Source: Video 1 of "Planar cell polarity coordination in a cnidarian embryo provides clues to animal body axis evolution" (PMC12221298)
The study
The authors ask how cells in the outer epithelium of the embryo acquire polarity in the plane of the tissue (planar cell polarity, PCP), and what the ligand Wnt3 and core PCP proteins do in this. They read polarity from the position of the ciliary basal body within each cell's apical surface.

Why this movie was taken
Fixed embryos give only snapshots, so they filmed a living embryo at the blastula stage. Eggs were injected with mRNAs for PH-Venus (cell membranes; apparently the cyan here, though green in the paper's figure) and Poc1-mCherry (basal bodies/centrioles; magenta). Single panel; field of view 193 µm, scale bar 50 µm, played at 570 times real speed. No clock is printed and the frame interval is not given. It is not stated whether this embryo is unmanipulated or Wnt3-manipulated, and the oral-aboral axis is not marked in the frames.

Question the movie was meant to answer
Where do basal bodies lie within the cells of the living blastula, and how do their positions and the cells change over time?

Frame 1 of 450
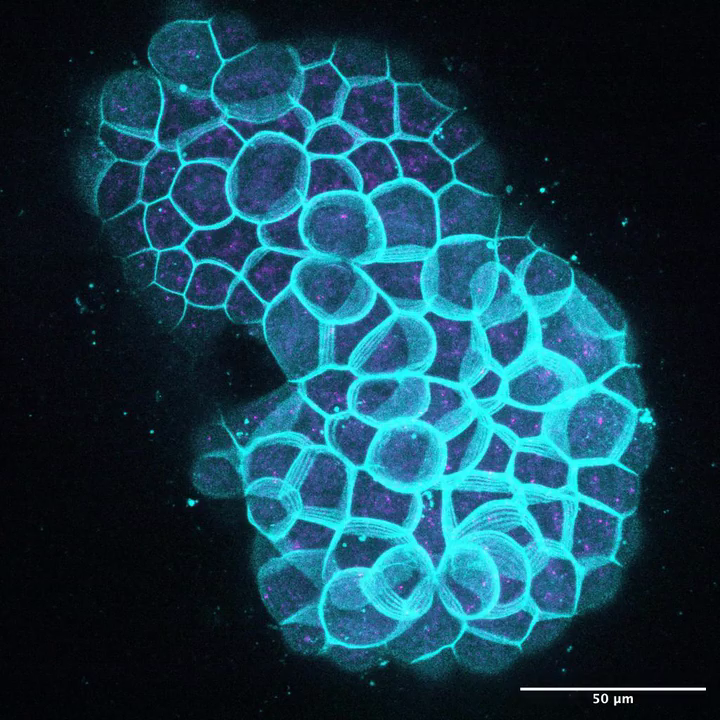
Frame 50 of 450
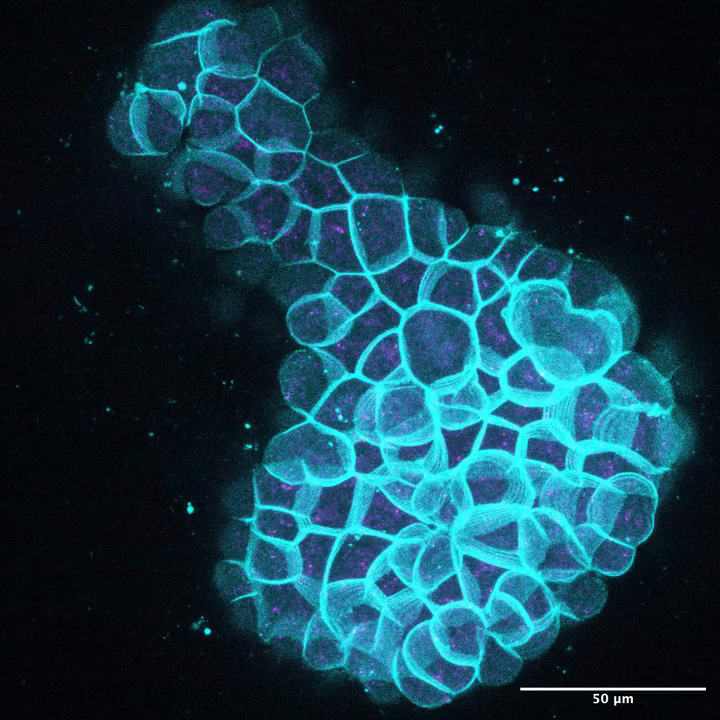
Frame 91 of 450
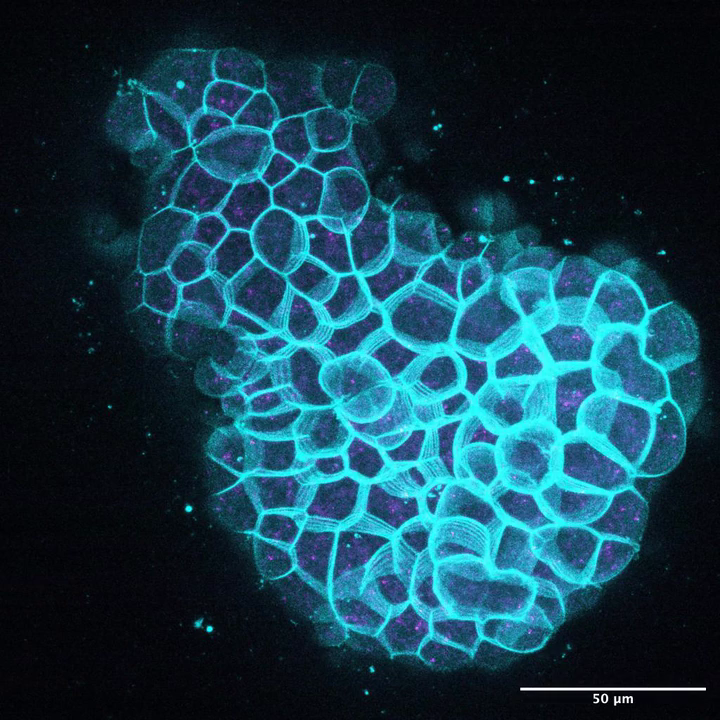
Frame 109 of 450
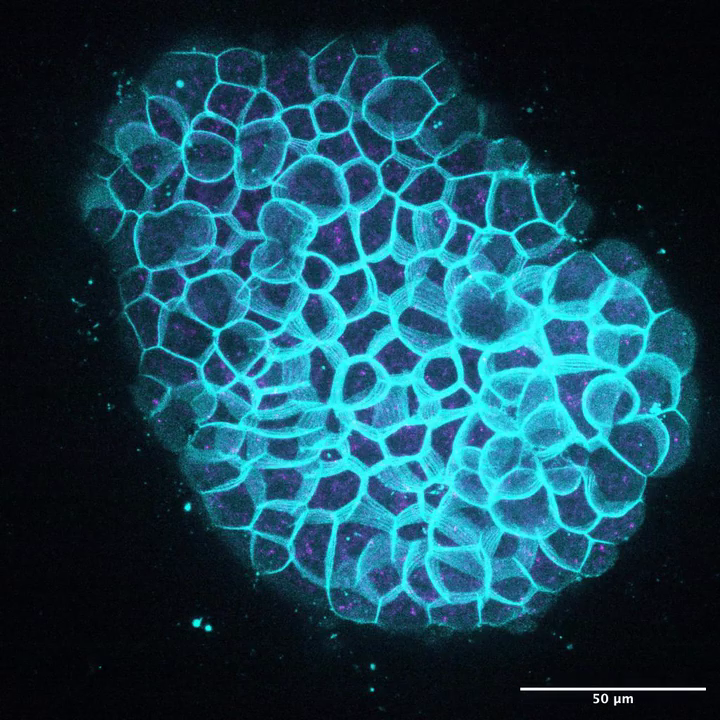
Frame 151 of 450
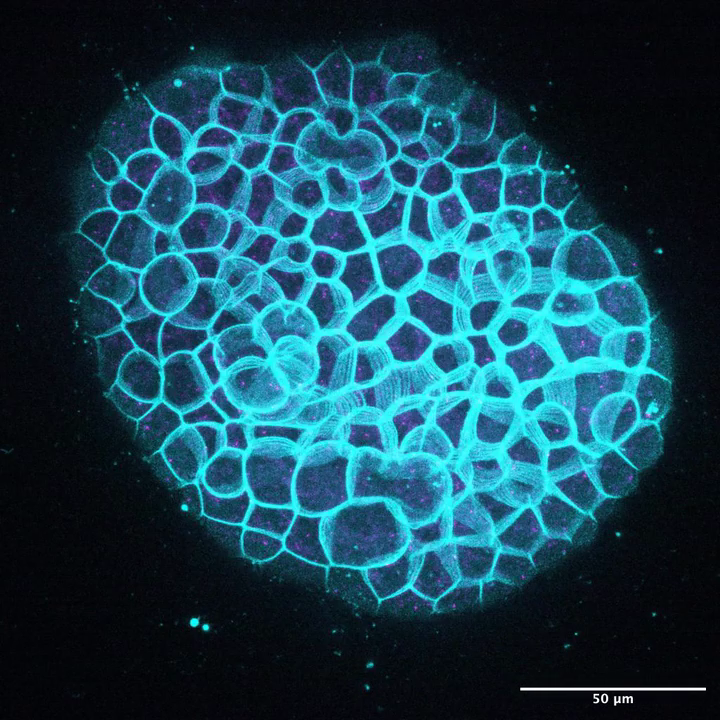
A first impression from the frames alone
A deeply bilobed blastula corrects its own shape into one oval while its cells keep dividing. Seen: two lobes joined by a neck that thins to a few cells around frames 64-77. The embryo is one broad body by frame 102 and nearly smooth by 115-127. Divisions continue throughout. Inference: re-adhesion of facing cells plus tissue-scale tension could act as an error-correcting rounding mechanism before polarity is read out. Rolling could account for part of the change in outline.

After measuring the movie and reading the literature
Lumpy jellyfish embryo rounds up, as normally drawn
The two-lobed outline of this one jellyfish embryo really does become a smooth oval, but the paper's own figures already show young Clytia embryos as lumpy and then round, and the cleft filled with newly visible cells while its visible sides did not move together.

Young Clytia embryos are hollow balls of cells that are not yet a tight epithelium. The first reader saw one go from two lobes to an oval and proposed error correction by re-adhesion and tissue tension. Limits first: this is one embryo without depth data, a second movie or any perturbation, so mechanism cannot be tested here.

The outline change is real. There are 75 acquired images, each repeated six times. Solidity falls from 0.91 to 0.79 by frames 66-72, then rises to 0.97 and stays there; three of three thresholds agree. The embryo becomes more lobed before it becomes less so. The neck is 26 um wide at frame 78 and 51 um one image later. Debris does not move.

If facing sides were drawn together, patches on the two lobes should approach. They do not: in four of four intervals from frame 78 to 102, net closure is at most 0.2 um, using 106, 84, 62 and 139 reliable patches, and an imposed 30-pixel closure is recovered exactly. Meanwhile the left flank gains 778 and then 803 um2, and by frame 90 twelve cells lie where there were none at frame 78. The opposite flank jumps by 1097 um2 at frames 96-102. Blurred cells come and go at these rims. I infer that folded or curved tissue left and re-entered the imaged depth. 

Several results count against a simple story. A dark pit at the cleft apex is ringed by cells at frame 84 and gone by 96, suggesting some local contact. Cleft walls below the imaged depth are invisible, and up to half of the patches were unusable. The brightness expected of rising out-of-focus cells is only slightly raised. Area in view grows after frame 72, although the paper describes compaction as the embryo becoming smaller. Rolling probably contributes, but the cleft never returns.

The source paper makes the overall change ordinary. Its stage series shows bilobed early, indented mid and round late blastulae, marked compaction, with epithelialisation around 7 hours; a schematic repeats this. A lobed start is thus a normal stage, not an error. Figure 2 and the text use Video 1 for basal bodies and divisions. Kraus et al. 2020, the likely detailed account, was not readable.

Verdict: the outline change is seen; its cause is untested; closure by the visible sides moving together is contradicted, and the adhesion-and-tension reading is not supported.

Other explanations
1. Re-adhesion of facing cells plus tissue tension closes the cleft (the first reader): about 12%. For: pit gone by f96 (1 pit); lasting oval. Against: no net approach of visible sides in 4 of 4 intervals. Not excluded below the imaged depth; tension and adhesion not measured. 
2. Pure rolling of an unchanged shape: about 10%. For: area in view and flank gains; early losses on both upper flanks with a 1277 um2 gain on the lower body at f6-42. Against: patches at f78-102 show median displacements of only 3.2-5.7 px; the outline never becomes bilobed again in the rest of the movie. 
3. Division-linked shape cycling: about 3%. For: lobing deepens once then reverses while cells get smaller. Against: one excursion only; division timing not measured. 
4. Splice, threshold or stage drift: under 1%.

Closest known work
Nearest opened: PMC12221298 (source). Same species and same irregular-to-round sequence; differs in being separate stills. What is left as new is only the time course in one embryo: deepening, then filling of a cleft within a few images. 
PMC2982836 (Clytia Poc1; opened at passages): time-lapse with near-synchronous divisions every 30 min; Poc1-morpholino embryos become folded. No account of normal blastula rounding in the passages read; its movies were not seen. 
PMC9123889 (Aurelia; opened at passages): cites Kraus, Chevalier & Houliston 2020 on Clytia cell shape, which did not appear in searches and was not read. 
PMC5155528 (sea urchin wrinkled blastulae; not opened, abstract opening only): different animal, wrinkles rather than lobes. 
PMC7098123, PMC10368294 (Hydractinia) and PMC7657476 (Clytia culture) opened at passages: nothing on shape correction.

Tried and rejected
Splices or irregular repeats (only regular 6-frame holds); threshold dependence (3 of 3 agree); stage drift. The first hand-picked 11-patch test was replaced by a grid with a positive control. The width minimum near s=16 um only measures the lobe tip; only s=65-69 um is used as neck. Cell counts are not used as a division rate. Prior-brightness test gave only a weak difference.

